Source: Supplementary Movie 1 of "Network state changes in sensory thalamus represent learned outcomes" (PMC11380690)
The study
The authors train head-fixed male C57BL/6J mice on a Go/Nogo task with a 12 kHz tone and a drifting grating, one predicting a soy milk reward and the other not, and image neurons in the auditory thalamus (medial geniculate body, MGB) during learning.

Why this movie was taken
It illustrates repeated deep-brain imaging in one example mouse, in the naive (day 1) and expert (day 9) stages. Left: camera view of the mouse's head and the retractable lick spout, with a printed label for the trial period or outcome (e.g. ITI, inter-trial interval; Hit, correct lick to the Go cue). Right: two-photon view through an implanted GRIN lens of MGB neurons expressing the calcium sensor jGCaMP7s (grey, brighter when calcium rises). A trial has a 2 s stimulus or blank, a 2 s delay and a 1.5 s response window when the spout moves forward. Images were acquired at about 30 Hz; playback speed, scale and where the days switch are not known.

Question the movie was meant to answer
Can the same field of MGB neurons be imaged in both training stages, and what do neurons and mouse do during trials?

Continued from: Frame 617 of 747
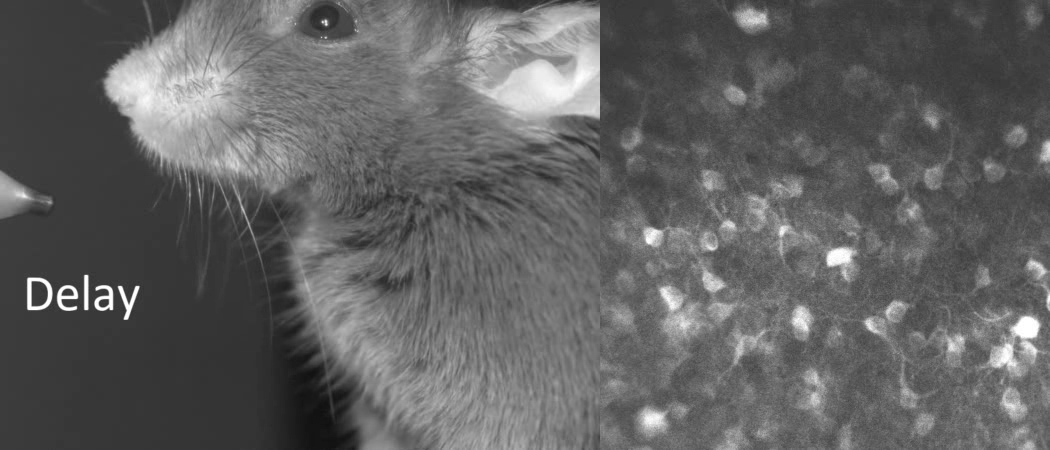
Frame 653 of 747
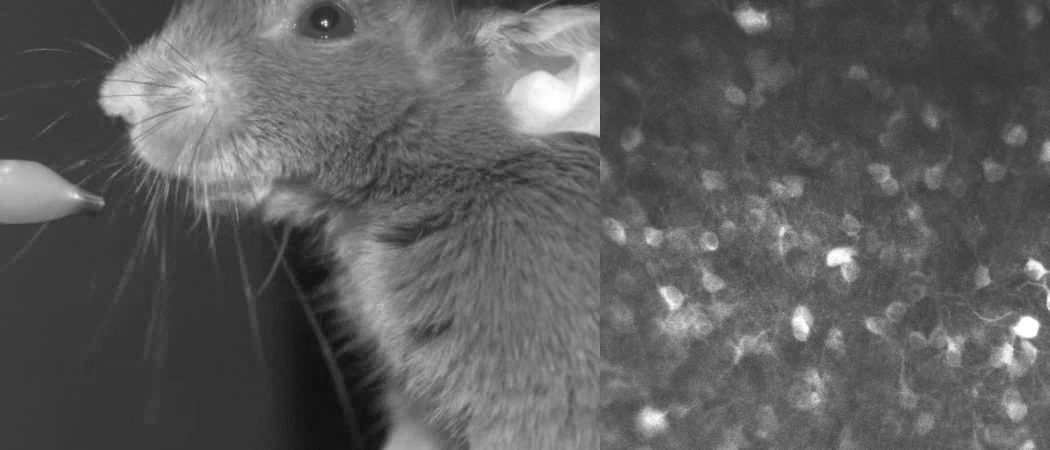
The expert mouse holds back through the delay, then mobilises its whole face as the reward becomes reachable. Its whiskers stay back and its mouth closed, but late in the delay a forepaw reaches forward beneath the chest and is drawn in again while the spout is still withdrawn. This could be preparation timed by expectation or an ordinary posture change; a similar reach came with the tone. After the delay label disappears the spout starts forward with the whiskers still back. Two frames later, within about 70 ms, the whiskers sweep forward, and then the snout, jaw and throat shift. The spout moves first, so it may be the trigger. No tongue is visible yet.

In the MGB, the tone response finishes decaying: fading somata outnumber brightening ones by about five to one, and the mean is back to its ITI level or slightly below. The long-process neuron and several cells in the bright cluster fade with it. A soma at the edge of the field rises against this trend before the face moves, so it could carry delay-related firing. A soma below the central bright neuron brightens only weakly and late, to no more than it showed during the tone. Depth drift remains possible for such single cells.

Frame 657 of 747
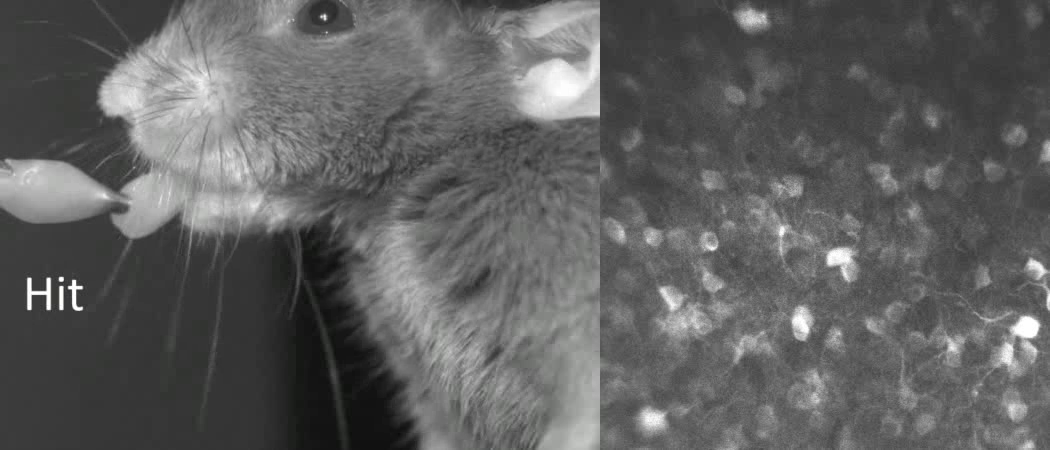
The expert mouse reaches for the reward while the spout is still arriving. Its jaw drops and its tongue extends to just short of the advancing tip; by the next view they touch and a Hit is scored, with the tongue curled around the tip. The tongue is therefore launched toward where the spout will be, although spout motion seen, heard or felt could still have triggered it. Contact comes about ten frames, a third of a second, after the spout starts to move, no clearly faster than on day 1, so this lick alone does not show learning. No milk is visible yet.

In the MGB, the mean signal starts to turn upward from its low point at the end of the delay. The ring-shaped soma brightens modestly, and the far-side bright cluster's long dendrites are clear, while no soma dims by a comparable amount. This ring-shaped cell lies at a different place from the one that brightened with the naive Hit, so the two should not be read as one neuron responding twice. Lick- or contact-related firing is possible, but jaw and pinna are moving and a depth shift could also sharpen cells.

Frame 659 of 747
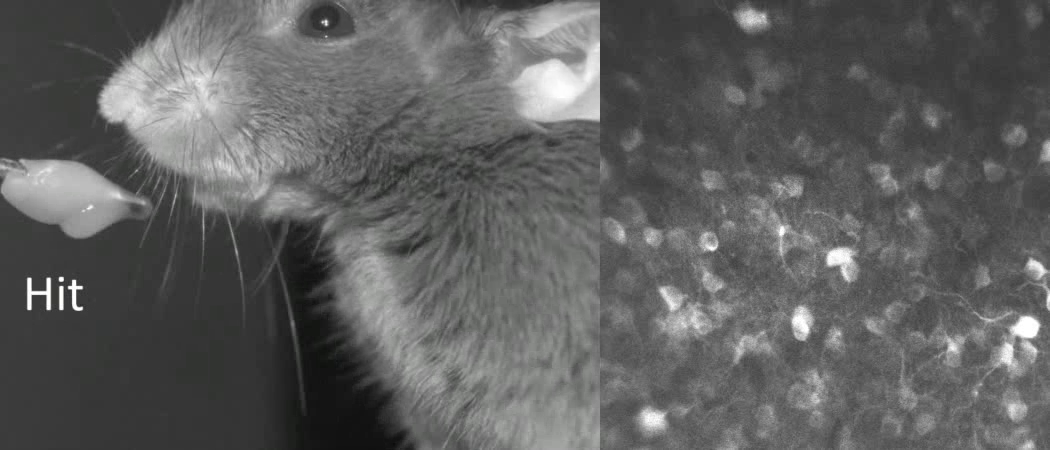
The mouse ends its first contact and draws the tongue back into the mouth, and the reward starts to arrive. The tongue that was curled around the spout tip is gone, and the jaw has risen almost shut while the throat shifts. Only two frames separate these states, about 70 ms, which fits the retraction half of a lick, since rodents typically lick several times per second. A glinting bulge of milk now hangs below the spout that was not visible at contact, so the first lick earned the milk rather than collected it, as in the naive trial. The spout tip now sits closer to the mouth, which supports the first lick having met it before it finished advancing.

The MGB neurons keep essentially the same jGCaMP7s pattern. Tongue withdrawal therefore has no visible effect here, but slow sensor decay would hide changes within a single lick.

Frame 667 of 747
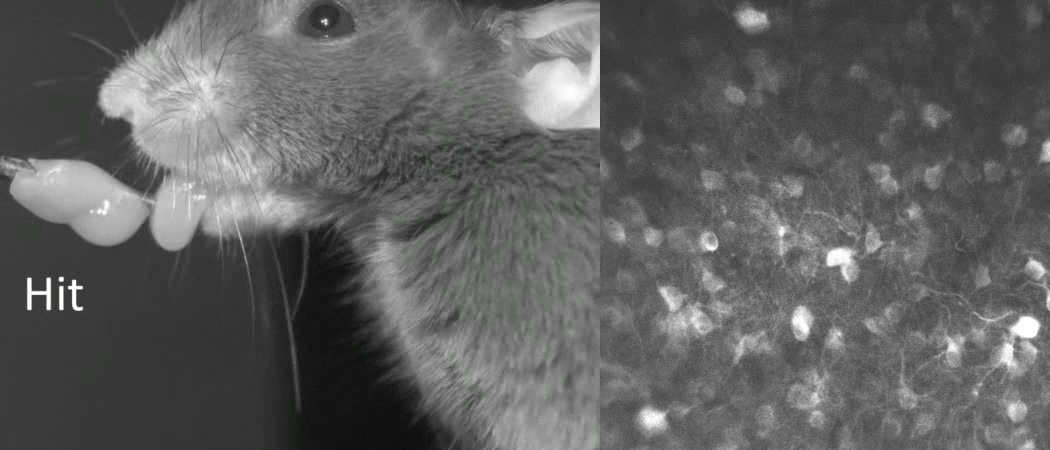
The expert mouse has moved from its first contact into rhythmic licking at a spout that now carries a full milk drop. The drop swells to its largest within a few frames of the first retraction. The mouth stays closed briefly, then the tongue comes out to the spout, is back inside two frames later, and is out again two frames after that. Successive protrusions are therefore about four frames apart, near 7.5 per second, within the 4 to 9 per second usual for head-fixed mice (PMC11870073) and equal to the naive mouse's rate. The spout hardly moves, so each cycle is probably paced by brainstem lick circuits while contact and milk sustain the bout.

In the MGB, a small second rise spreads through the field after the Hit, as it did in the naive trial: more somata brighten than dim, and the neuropil brightens slightly. A soma beside the central bright neuron gains most, steadily across these lick cycles rather than following each one. Reward- or movement-related firing could sum this way in jGCaMP7s, but licking may also shift the plane, and the two cannot be separated here.

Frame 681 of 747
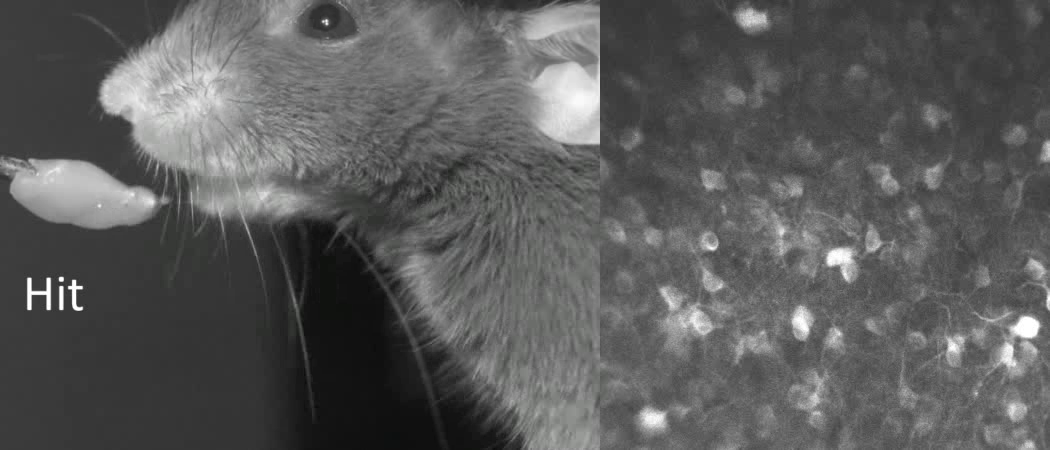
The expert mouse is drinking: repeated licks are draining the milk drop from the spout. The drop below the tip shrinks over these 14 frames, about half a second, and after the latest withdrawal the spout looks clearly slimmer, with a small bead left at its point. The tongue is out every fourth frame and back inside in the views between, so the 7.5-per-second rhythm runs through the interval without a missed lick. Each contact lifts a little milk on the tongue, while brainstem circuits pace the cycle.

In the MGB, the small rise that accompanied the Hit peaks early in this interval and then subsides, although licking and drinking continue, so it does not simply track either. The soma beside the central bright neuron stays clear, and one below the ring-shaped cell becomes a little clearer, while the ring-shaped soma, the process-bearing neuron and the bright cluster's fibre fade. None follows single licks. A transient response to contact or reward onset would look like this, but slow depth drift, perhaps as the neck and chest settle, could contribute to the gains and losses.

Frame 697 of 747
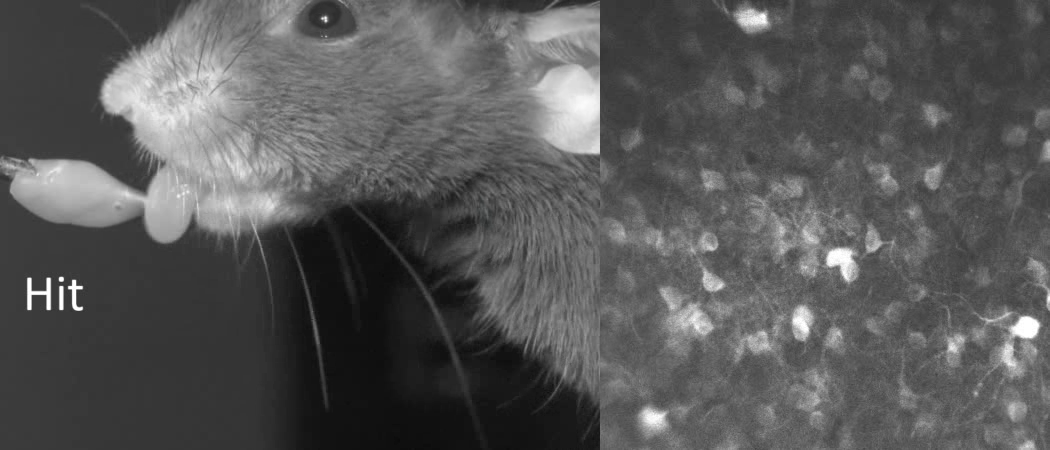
The expert mouse takes the last of the milk drop and keeps licking while its neck and chest draw back, so the reward bout now involves a posture change. Early in the interval the tongue pulls the remaining bead into a bridge between spout and mouth; within a few frames the drop is gone and only the smooth bulb and narrow tip of the spout are left. The drop therefore lasted about a second after the Hit. The tongue still returns at about four-frame spacing and finally curls down in contact with the tip, so the rhythm outlasts the visible milk.

In the MGB, the ring-shaped soma and a soma near the far-side bright cluster fade, while the soma below the ring-shaped cell, the lower part of the central bright neuron and fine processes between them become clearer. The ring-shaped cell therefore does not stay bright throughout licking, which weakens a simple lick-driven account; reward onset remains possible. Gains and losses are now nearly balanced and the central neuron's outline changes, so a depth shift accompanying the neck's withdrawal probably explains part of this.

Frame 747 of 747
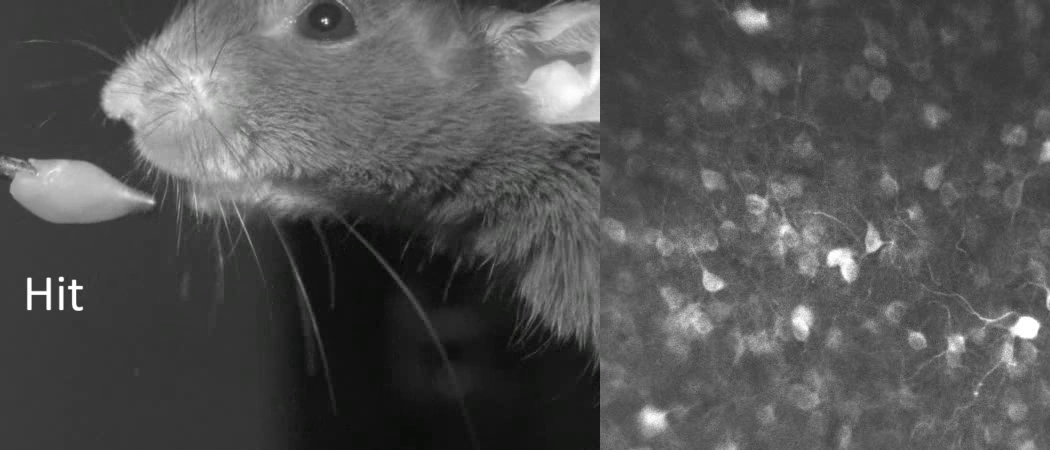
The expert mouse is still licking 3 s after first contact, as the naive mouse also did, although no milk has been visible for about two seconds. The tongue comes out about nine times in this interval, sometimes every four frames and sometimes after a gap of up to a third of a second, so the bout loosens rather than stops and restarts. The spout keeps its narrow point with or without the tongue. The mouse may be taking residue or checking for more.

In the MGB, there is no further population rise; the mean drifts slightly below its ITI level. The ring-shaped soma brightens and fades again while licking continues throughout, so it does not follow the tongue. A soma near the central bright neuron's arching dendrite gains most. The soma beside the central bright neuron, the arching dendrite and the far-side bright cell's processes sharpen, while the hazy cluster fades. With the neck also settling back, depth drift remains likelier than a shared reward response.

Recurring landmarks show that essentially the same field was imaged on both days, and both trials show a broad rise during the tone, but two Hits cannot establish learning-related change.

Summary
The MGB passes sound-driven activity from the inferior colliculus to cortex, and jGCaMP7s reports its neurons' calcium slowly. A card names the first trial as naive day 1. The mouse licks at air between trials (frame 123) and again about 1 s into the rewarded tone (215-217), then waits through the delay. When the spout advances it licks, scores a Hit (313), receives a milk drop (317), and licks on until about 403. A card (405) announces expert day 9. That mouse waits (465), sweeps its whiskers and reaches with a forepaw about 0.13 s into the tone without a visible lick (529-537), then holds back through the delay. It extends its tongue as the spout arrives, scores a Hit (657), drains the milk drop by about 690, and licks on at up to 7.5 per second to 747. Tone and delay labels each last about 60 frames, so playback is real time. In both trials the MGB field brightens broadly during the tone, with far more somata gaining than losing signal, then fades. A smaller rise follows each Hit. Individual cells differ in timing, and depth shifts probably contribute during licking.

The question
The movie answers this largely. The same field is imaged on both days: the two days' average images align almost without shift, and the central bright neuron, an upper bright soma, a lower one and a far-side cluster keep their arrangement. Cell-by-cell identity is less certain because many dim somata differ. The behaviour is clear: both trials end in Hits, with a tongue lick during the naive tone and whole-face movement during the expert tone. The neurons respond during the tone in both. On day 1 the rise is half complete about 0.4 s into the tone, well before the face moves at 1 s, so movement cannot have started it. On day 9 movement begins so early that sound and movement cannot be separated. Two Hits, without Nogo trials, cannot show learning.

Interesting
First, the expert's face moves within about 0.13 s of the tone and no lick follows, whereas the naive face moves after 1 s and licks. Training may speed arousal or expectation while holding the tongue back; in another Go/Nogo study, trained mice moved more during the stimulus and movement affected MGB signals (PMC7371423). Confidence is low, with one trial each; track whiskers, paws and tongue across many Go and Nogo trials.

Second, the population signal peaks early in the delay on day 1 but about 0.7 s into the tone on day 9, and on day 9 it is back to its ITI level before the spout moves. Training might shorten or sharpen the response, or the early movement might add a fast component. Confidence is low; compare the time course over many trials, matched for movement, with Nogo and tone-omitted trials.

Third, the central neuron stays saturated on both days, and a far-side cell rivals it on day 9. Sensor accumulation, focal depth or raised resting calcium could explain this. I am fairly sure that brightness here is not simply task activity, but not of the cause. Check nuclear filling and measure fluorescence at matched depth in untrained mice over the same days.

